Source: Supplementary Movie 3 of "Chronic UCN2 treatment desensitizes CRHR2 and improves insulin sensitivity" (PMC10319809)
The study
The authors give UCN2 acutely or chronically to mice, isolated muscle and cultured cells, and examine its effects on glucose handling and on signalling by CRHR2, a G protein-coupled receptor. In HEK293 cells they also ask where the receptor and its ligand are located after treatment.

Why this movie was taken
It is one of four live-cell confocal movies, and it is the control without the transfected receptor. Wild-type HEK293 cells, not transfected with CRHR2, are treated with fluorescently labelled UCN2 (FAM-UCN2) over 24 h. Companion movies show CRHR2-transfected cells given FAM-UCN2 or saline. Blue is Hoechst (nuclei), red is LysoTracker (acidic compartments), green is FAM-UCN2. Single merged panel, 720 by 720 pixels, 34 frames, some of them repeats; no clock is printed and the frame interval is not stated. The FAM-UCN2 concentration for this movie is not stated. Scale bar 10 µm.

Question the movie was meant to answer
In cells not transfected with CRHR2, where is the FAM-UCN2 signal relative to the cells and their acidic compartments, and does this change over 24 h?

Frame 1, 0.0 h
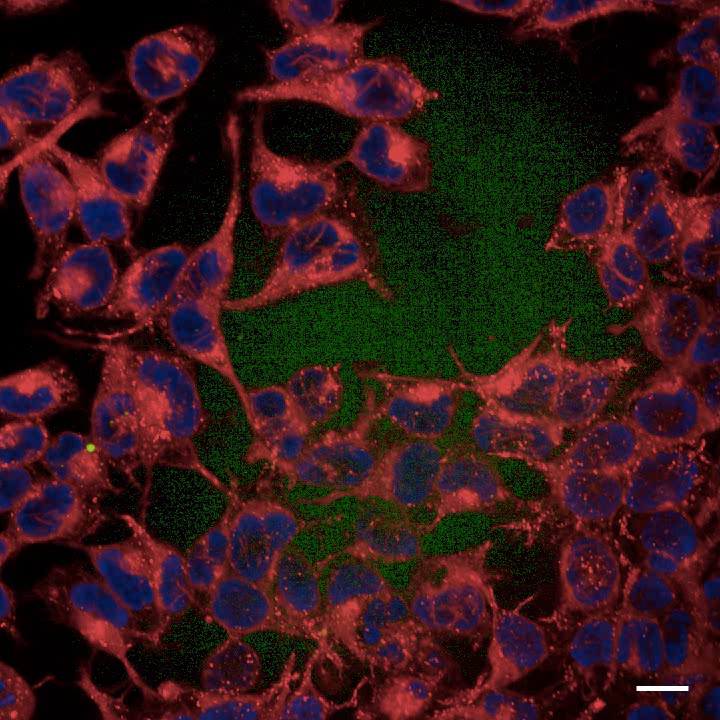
These HEK293 cells serve as the receptor-free baseline. UCN2 is a peptide hormone that should not readily cross a lipid membrane, and it binds selectively to CRHR2 (PMC7226788). In cells expressing CRHR2, ligand binding at the surface activates Gs and cAMP signalling, and work on this receptor family shows that arrestin recruitment and endocytosis can follow, probably carrying ligand toward endosomes and lysosomes. Without transfected CRHR2, FAM-UCN2 could still enter by slow fluid-phase uptake, nonspecific adsorption or any low endogenous receptor, and the 24 h exposure tests how much those routes deliver.

At the start, the peptide is mostly extracellular: FAM-UCN2 fills the cell-free spaces as a diffuse haze, while the cell bodies exclude it and no membrane rim stands out. The haze fades away from the centre even in open medium, probably from uneven illumination or detection rather than a peptide gradient. Sparse grains over some central nuclei could be noise or out-of-focus medium. One bright spot at the edge of a left-hand cell's acidic patch overlaps LysoTracker already. It may be aggregated peptide, but saline-treated companion cells also carry such bodies in the FAM channel, so a pre-existing autofluorescent body is as likely.

Most cells look adherent and healthy, with long processes, although a few lower cells have small, fragmented-looking nuclei. LysoTracker marks scattered acidic vesicles and dense patches beside indented nuclei, over a diffuse cytoplasmic background. Fluorescein dims at acidic pH, so lysosomal peptide could be under-reported.

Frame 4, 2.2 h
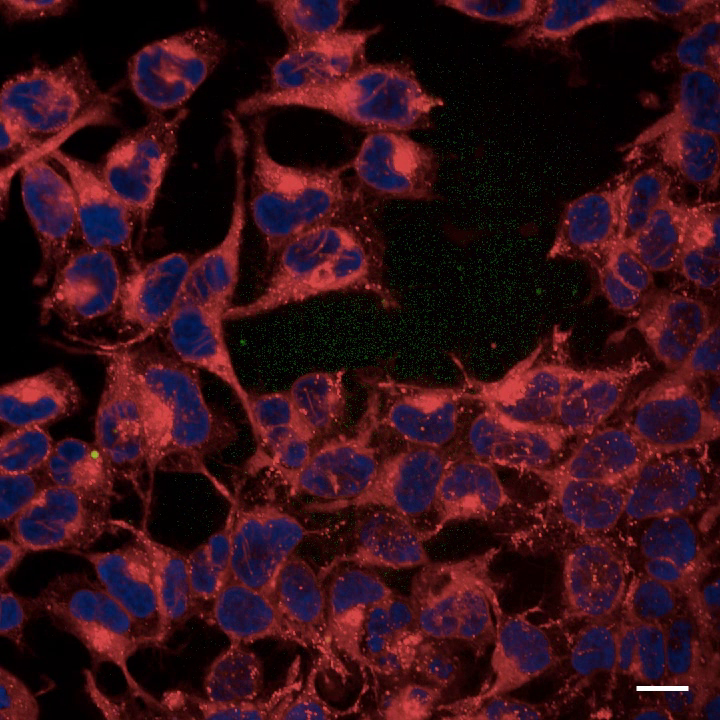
The FAM-UCN2 haze in the medium fades sharply without a matching gain inside the cells. It falls with each new exposure, leaving only about a sixth or less of the original grain density in the open space by 2.2 h. It vanishes first from the narrow gaps among the lower cells and lingers in the large open space. LysoTracker vesicles and perinuclear patches gain no detectable FAM, so mass uptake is a poor explanation. CRHR2-transfected companion cultures lose their haze over the same hours, so the loss is not peculiar to cells lacking the receptor. Adsorption to the dish, mixing, bleaching or a focus shift are possible causes; proteolysis alone would probably leave the fluorophore glowing. The haze also sits near the detection limit, so a modest fall would look large.

A few discrete FAM specks now stand out in cell-free areas, consistent with peptide aggregating or sticking to the substrate. The clearest is as bright as at the start and has simply emerged from the fading haze. The grains over nuclei disappear with the haze, favouring background over nuclear peptide. The cells stay attached, shifting only slightly, with their acidic compartments retained.

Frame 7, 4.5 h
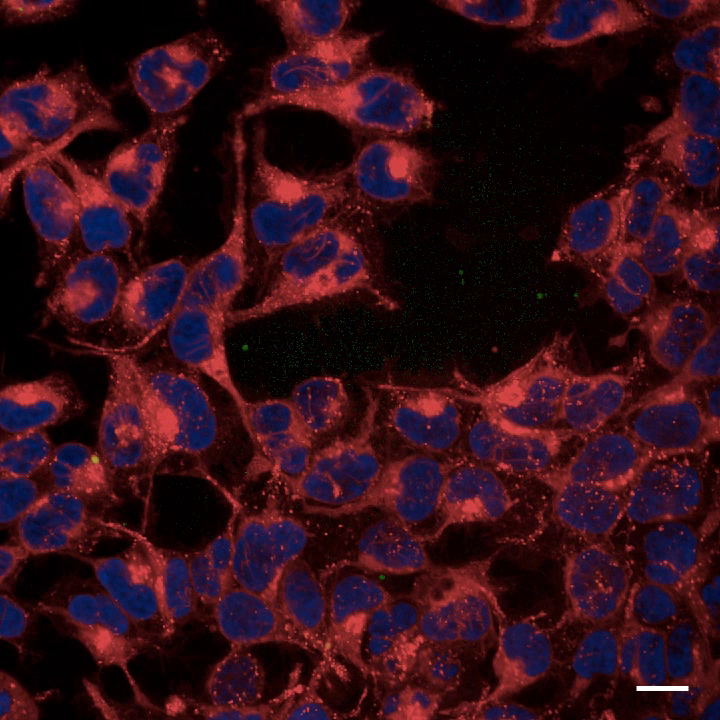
FAM-UCN2 keeps disappearing from the medium, still without visible loading of these receptor-free cells. The haze thins sharply by 3.0 h, then more slowly, leaving a sparse remnant in the open space. The plane of focus shifts in the single exposure shown at both 3.0 h and 3.8 h, when more LysoTracker vesicles appear over the nuclei, then largely recovers by 4.5 h as the nuclear folds return. The haze does not recover with it, so defocus alone is a weaker explanation; adsorption, mixing or bleaching remain possible. Those extra vesicles are therefore not evidence of lysosome formation.

The specks in open areas persist, keeping their positions relative to nearby cells, as expected for peptide stuck to the substrate. One more speck appears among the lower cells, too isolated to show regulated uptake. The spot at the edge of the left-hand cell's acidic patch dims in the FAM channel while its LysoTracker overlap, present from the start, continues. It moves with that cell, so it is probably attached to or inside it, and its dimming gives no sign of new uptake. Perinuclear acidic patches remain, with no clear FAM accumulation.

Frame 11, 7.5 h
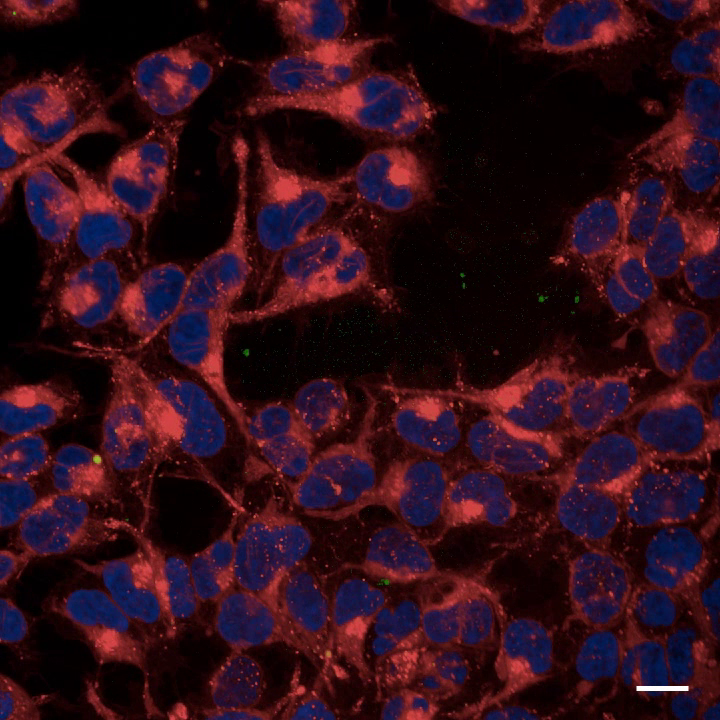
The receptor-free cells still take up little detectable FAM-UCN2, while the peptide left outside them is increasingly seen as particles. The haze thins to a few grains as the specks in the open space stand out more, including some near the right-hand cells that were barely visible before. They hold their places, so peptide is probably aggregating or adding to substrate-bound deposits, although sharper focus could also brighten them. The spot beside the left-hand cell brightens again, so its earlier dimming did not mean the material was lost; whether it is inside the cell remains unresolved.

LysoTracker still marks perinuclear patches without broad FAM loading. A few very faint points of possible overlap in upper-left cells could be slow fluid-phase uptake or autofluorescent lysosomes, but they are close to noise.

One cell loses the thin end of its long process. The swelling near the tip has been there since the start and hardly moves, but the strand beyond it still reaches toward the cell above at 5.2 h and is missing by 7.5 h. This probably reflects lost adhesion followed by actomyosin-driven retraction of the end, although the focus changes here too. It is ordinary HEK293 remodelling with nothing here linking it to UCN2.

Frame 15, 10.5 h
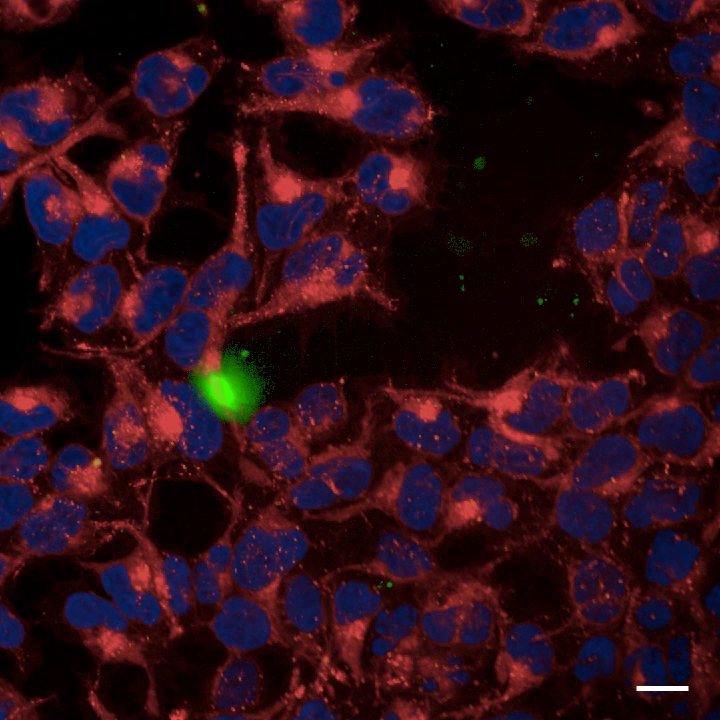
These receptor-free cells still show no broad loading with FAM-UCN2, even though a very bright FAM-positive body appears among them between 9.8 and 10.5 h. It lies across the tapering process of one cell and spills over the adjacent cell-free space. Its sudden arrival and smooth halo, while neighbouring cells keep their shape, suggest a peptide aggregate or labelled debris settling from the medium, mostly out of focus, rather than endocytosis, which should build gradually in vesicles. A dead cell fragment that trapped peptide is possible, though no separate Hoechst-stained nucleus is evident. LysoTracker overlap in its core probably comes from the process beneath.

Fainter FAM patches emerge in the open space from 8.2 h, persisting beside the older specks, so extracellular deposits are accumulating. One tiny FAM point recurs within an upper-left cell's perinuclear acidic patch, so it is unlikely to be noise. Trace fluid-phase uptake could produce it, but saline-treated companion cells also show such points in acidic compartments by this time, so autofluorescence or another dye's signal is equally possible. The withdrawn process holds its length, so its retraction has stalled.

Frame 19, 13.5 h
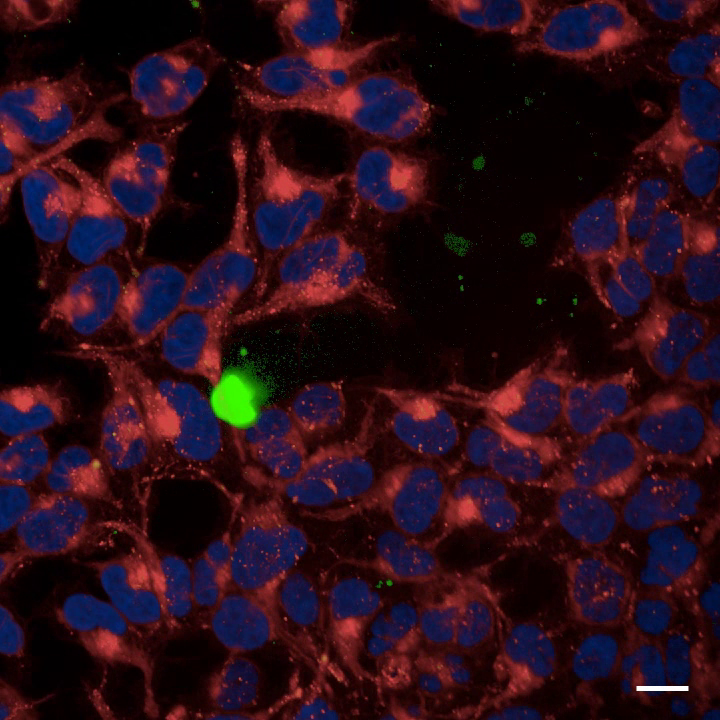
The bright FAM-positive body has probably settled against these receptor-free cells. By 11.2 h it has compacted into a sharply bounded mass about 10 µm long, lying across the tapering process and the neighbouring gap. It then slides nearly 2 µm toward the lower cells and by 13.5 h gains a notch on the side facing the open space. Its abrupt focusing and changing outline fit a loose aggregate, or a dying cell or fragment that trapped peptide. The earlier absence of a Hoechst-stained nucleus is weak evidence against a dead cell, because saturated FAM signal could mask one. Nearby living cells largely keep their shape and stay unlabelled, so they are neither engulfing it nor taking up peptide released from it in detectable amounts.

Deposits in the open space persist, with the broader patches clearer. A few faint FAM points now overlap LysoTracker along a thin process of an upper-left cell. Trace fluid-phase uptake or peptide stuck to the surface could explain them. Perinuclear acidic compartments still show no broad loading.

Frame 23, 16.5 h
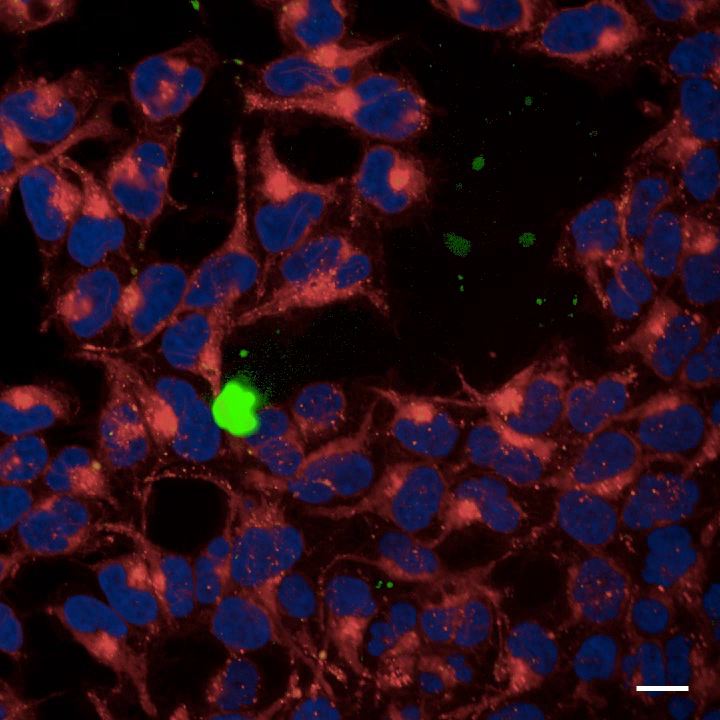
The receptor-free cells remain poor at acquiring FAM-UCN2, even with a concentrated source pressed against them. The bright body slides steadily, 1 to 2 µm toward the lower cells between 13.5 and 16.5 h, while the substrate-bound speck beside it stays put, so it seems only loosely attached. Its notch deepens and its outline becomes more lobed by 16.5 h. This would suit a clumped aggregate settling or a fragmenting dead cell, but saturation hides any internal structure. The tapering process that ran beneath it loses its far end over the same hours, fading from view by about 16.5 h. Retraction is likely, though a focus change could contribute. The neighbours extend no visible phagocytic cup and show no broad loading.

The faint FAM points in upper-left cells nearly vanish from 14.2 to 15.8 h, then return by 16.5 h along thin processes and in a perinuclear acidic patch. Vesicles over the nuclei come and go too, so a changing focal plane probably explains the gap better than peptide loss and re-uptake. Another FAM point overlaps LysoTracker just below the body. Together these fit trace nonspecific uptake, surface adhesion or autofluorescence, without clear progressive lysosomal delivery. The broader deposits in the open space brighten a little.

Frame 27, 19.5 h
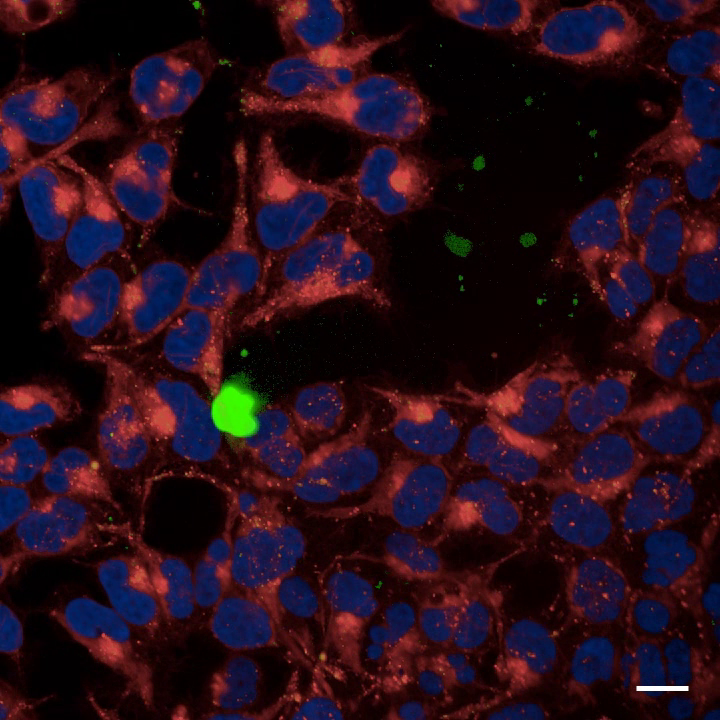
The acidic compartments of these receptor-free cells now give more signal in the FAM channel, but this need not be FAM-UCN2. Several perinuclear LysoTracker patches, including that of the cell touching the bright body, carry a faint mottle. Saline-treated companion cells develop a similar signal over the same hours without any labelled peptide. Autofluorescent lysosomal material or another dye's emission could therefore explain it, and slow fluid-phase uptake is only a possible addition. In CRHR2-transfected companion cells the acidic compartments are already several times brighter.

From 17.2 h, FAM points also overlap LysoTracker in the bulb and shaft of the withdrawn process, and they remain, more faintly in the bulb, at 19.5 h. Being discrete, they are hard to explain as glare from the body. They could lie in vesicles or be peptide stuck to the cell or the substrate beneath it, and focus changes affect how many are seen.

The bright body stays put with its notched outline, while the halo on its upper edge strengthens and a faint one shows below it. This could be loose material shifting or out-of-focus peptide, and its neighbours still show no visible engulfment. The FAM point just below it is no longer visible, so that overlap was not stable lysosomal accumulation. The broad deposits in the open space brighten further, but the paired specks among the lower cells fade to one, through focus, detachment or uptake.

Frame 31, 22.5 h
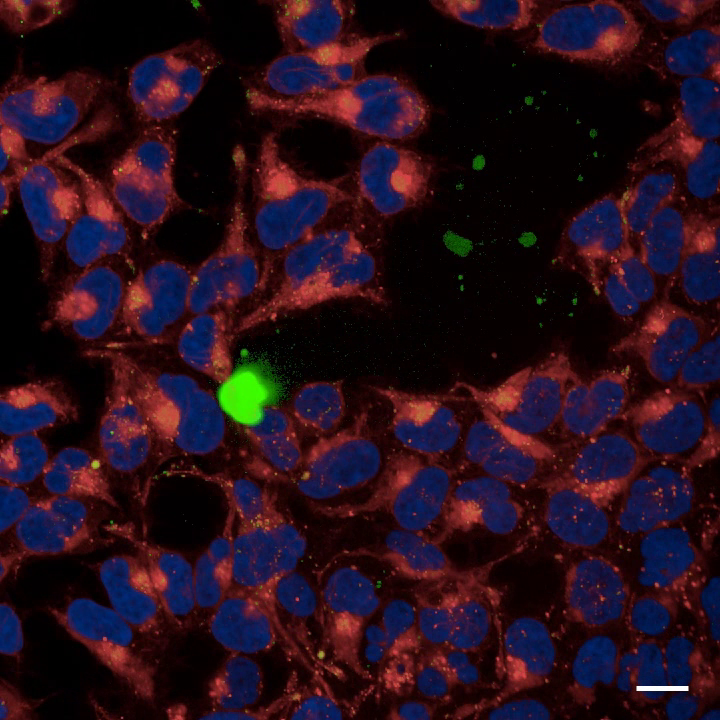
These receptor-free cells carry FAM-channel points in more of their acidic compartments, but this alone does not show peptide delivery. One upper-left cell keeps a mottled signal in its perinuclear LysoTracker patch throughout the interval, and by 22.5 h points also overlap vesicles in the right-hand group and among the lower cells. Acidic patches of saline-treated companion cells brighten to a similar degree at these times, so autofluorescent lysosomal material or a change in the dyes is a sufficient explanation. Fluid-phase uptake, or a low level of endogenous receptor, could still add a little. Faint points outside the bright patches also become more numerous, and these are sparser in the saline cells, so some are probably peptide. Signal in the bulb of the withdrawn process fades in the single exposure shown at 21.0 and 21.8 h and returns, so focus still affects the count. The signal remains sparse, without a membrane rim or broad loading.

The bright body creeps about 3 µm toward the open space while the speck beside it stays put, which supports loose attachment. The neighbouring nuclei shift and reshape too, and another nucleus enlarges in the plane beside the rounded gap, so cell movement may be nudging the body. Its halo broadens on the open side, through spreading material or defocus. Extracellular deposits brighten, and a few more become visible.

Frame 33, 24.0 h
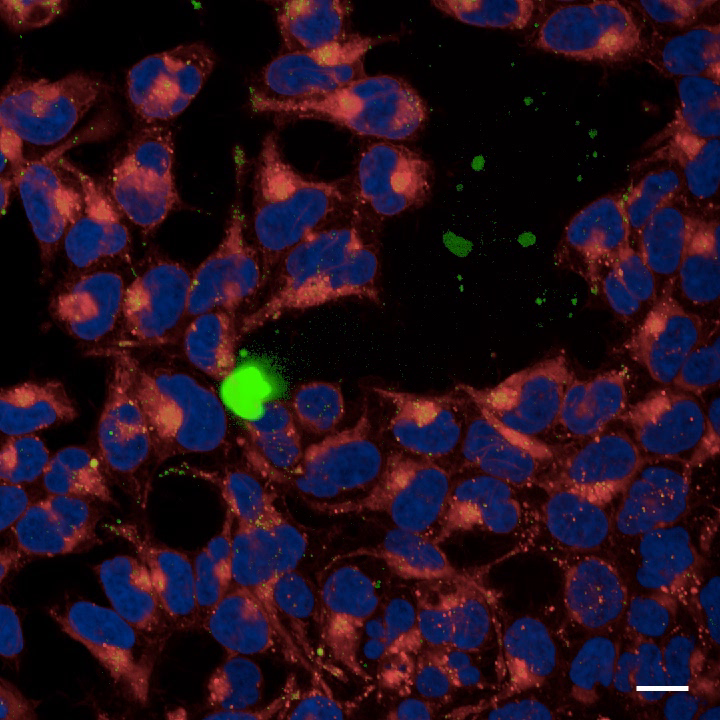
The receptor-free cells end the movie without broad FAM-UCN2 loading, and some of their apparent uptake looks like peptide stuck outside. By 23.2 h the withdrawn process loses LysoTracker signal, including its diffuse background, from the bulb and upper shaft, while FAM points stay in place. The same happens along the thin strand bordering the rounded gap among the lower-left cells. The processes probably retracted from peptide attached to the substrate, or left membrane remnants behind; a focus shift toward the dish could contribute. Loss of acidity alone would brighten fluorescein but would not easily remove the whole process.

FAM-channel mottling is now visible in the perinuclear acidic patches of many cells, including one upper-left cell and the cell touching the bright body. Saline-treated companion cells reach a similar level in their acidic patches, so this mottling is not evidence of internalised peptide, although trace fluid-phase uptake cannot be excluded. The FAM points left behind by the processes have no clear saline counterpart and are more likely to be peptide. The body creeps about 1 µm farther toward the open space, without visible engulfment. Over 24 h, FAM-UCN2 is thus mainly extracellular, shifting from haze to deposits that are still brightening, with ambiguous overlap with acidic compartments.

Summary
UCN2 should not readily cross a lipid membrane, so without transfected CRHR2 its entry depends on slow fluid-phase uptake, adsorption or any endogenous receptor. At 0.0 h, FAM-UCN2 fills the medium as a haze that the HEK293 cells exclude, and no membrane rim is visible. The haze fades sharply by about 3 h without matching signal inside the cells; adsorption, mixing or bleaching could explain this, and the receptor-transfected cultures lose theirs too. Peptide-positive specks and then patches emerge on the open substrate from about 2 h, stay in place and keep brightening to 24 h. A bright FAM-positive body arrives at about 9.8–10.5 h, compacts by 11.2 h, becomes notched and creeps, without visible engulfment by its neighbours.

Sparse FAM points overlap LysoTracker from about 13.5 h. By 24 h, faint FAM-channel signal mottles the perinuclear acidic patches of many cells. A similar rise occurs in saline-treated cells that received no labelled peptide, so slow endolysosomal accumulation is possible but not shown.

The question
The movie answers this mostly. FAM-UCN2 is mainly extracellular throughout, moving from diffuse haze (0.0 h) to discrete deposits (4.5 h onward). Acidic compartments show no clear FAM gain early; sparse overlap appears at 13.5–19.5 h and is most widespread at 24.0 h, still without a membrane rim or strong loading.

The companion movies set the scale. CRHR2-transfected cells given FAM-UCN2 show labelled cell edges by about 2 h and then strong overlap with LysoTracker. By 24 h the FAM-channel rise in their brightest acidic areas is roughly three to five times that seen here, whereas saline-treated cells rise about as much as these. This supports CRHR2-dependent uptake. It remains provisional: display settings and peptide concentration may differ between movies, the saline cells carry CRHR2, and fluorescein dims in acid. This is also a single merged plane with focus shifts and only 25 distinct exposures, about one per hour.

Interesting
1. FAM points remain where a long process and a thin strand lose LysoTracker signal (23.2–24.0 h). Retracting cells may leave peptide-bearing membrane or expose adsorbed peptide. Moderately sure of the pattern, unsure of the cause. Test with a membrane dye, z-stacks and cell-free coated dishes.

2. The late FAM-channel mottling of perinuclear acidic patches has a counterpart in saline-treated cells. Lysosomal autofluorescence, or emission from another dye after repeated imaging, may explain most of it; receptor-independent peptide delivery would be a small addition. Fairly sure of the gain, doubtful that it is peptide. Test with untransfected saline cells, cells without LysoTracker or Hoechst, unlabelled-peptide and free-FAM controls, and a pH-insensitive dye.

3. The bright body stays beside living cells for over 13 h without visible engulfment. Similar bodies occur in the receptor-transfected cultures given FAM-UCN2, so its presence does not depend on the receptor. It could be aggregated peptide or a dead cell that trapped it; a dead cell would suggest that loss of membrane integrity, not a receptor, allows heavy labelling. Low confidence. Test with a viability dye, lower detector gain, and filtered peptide.

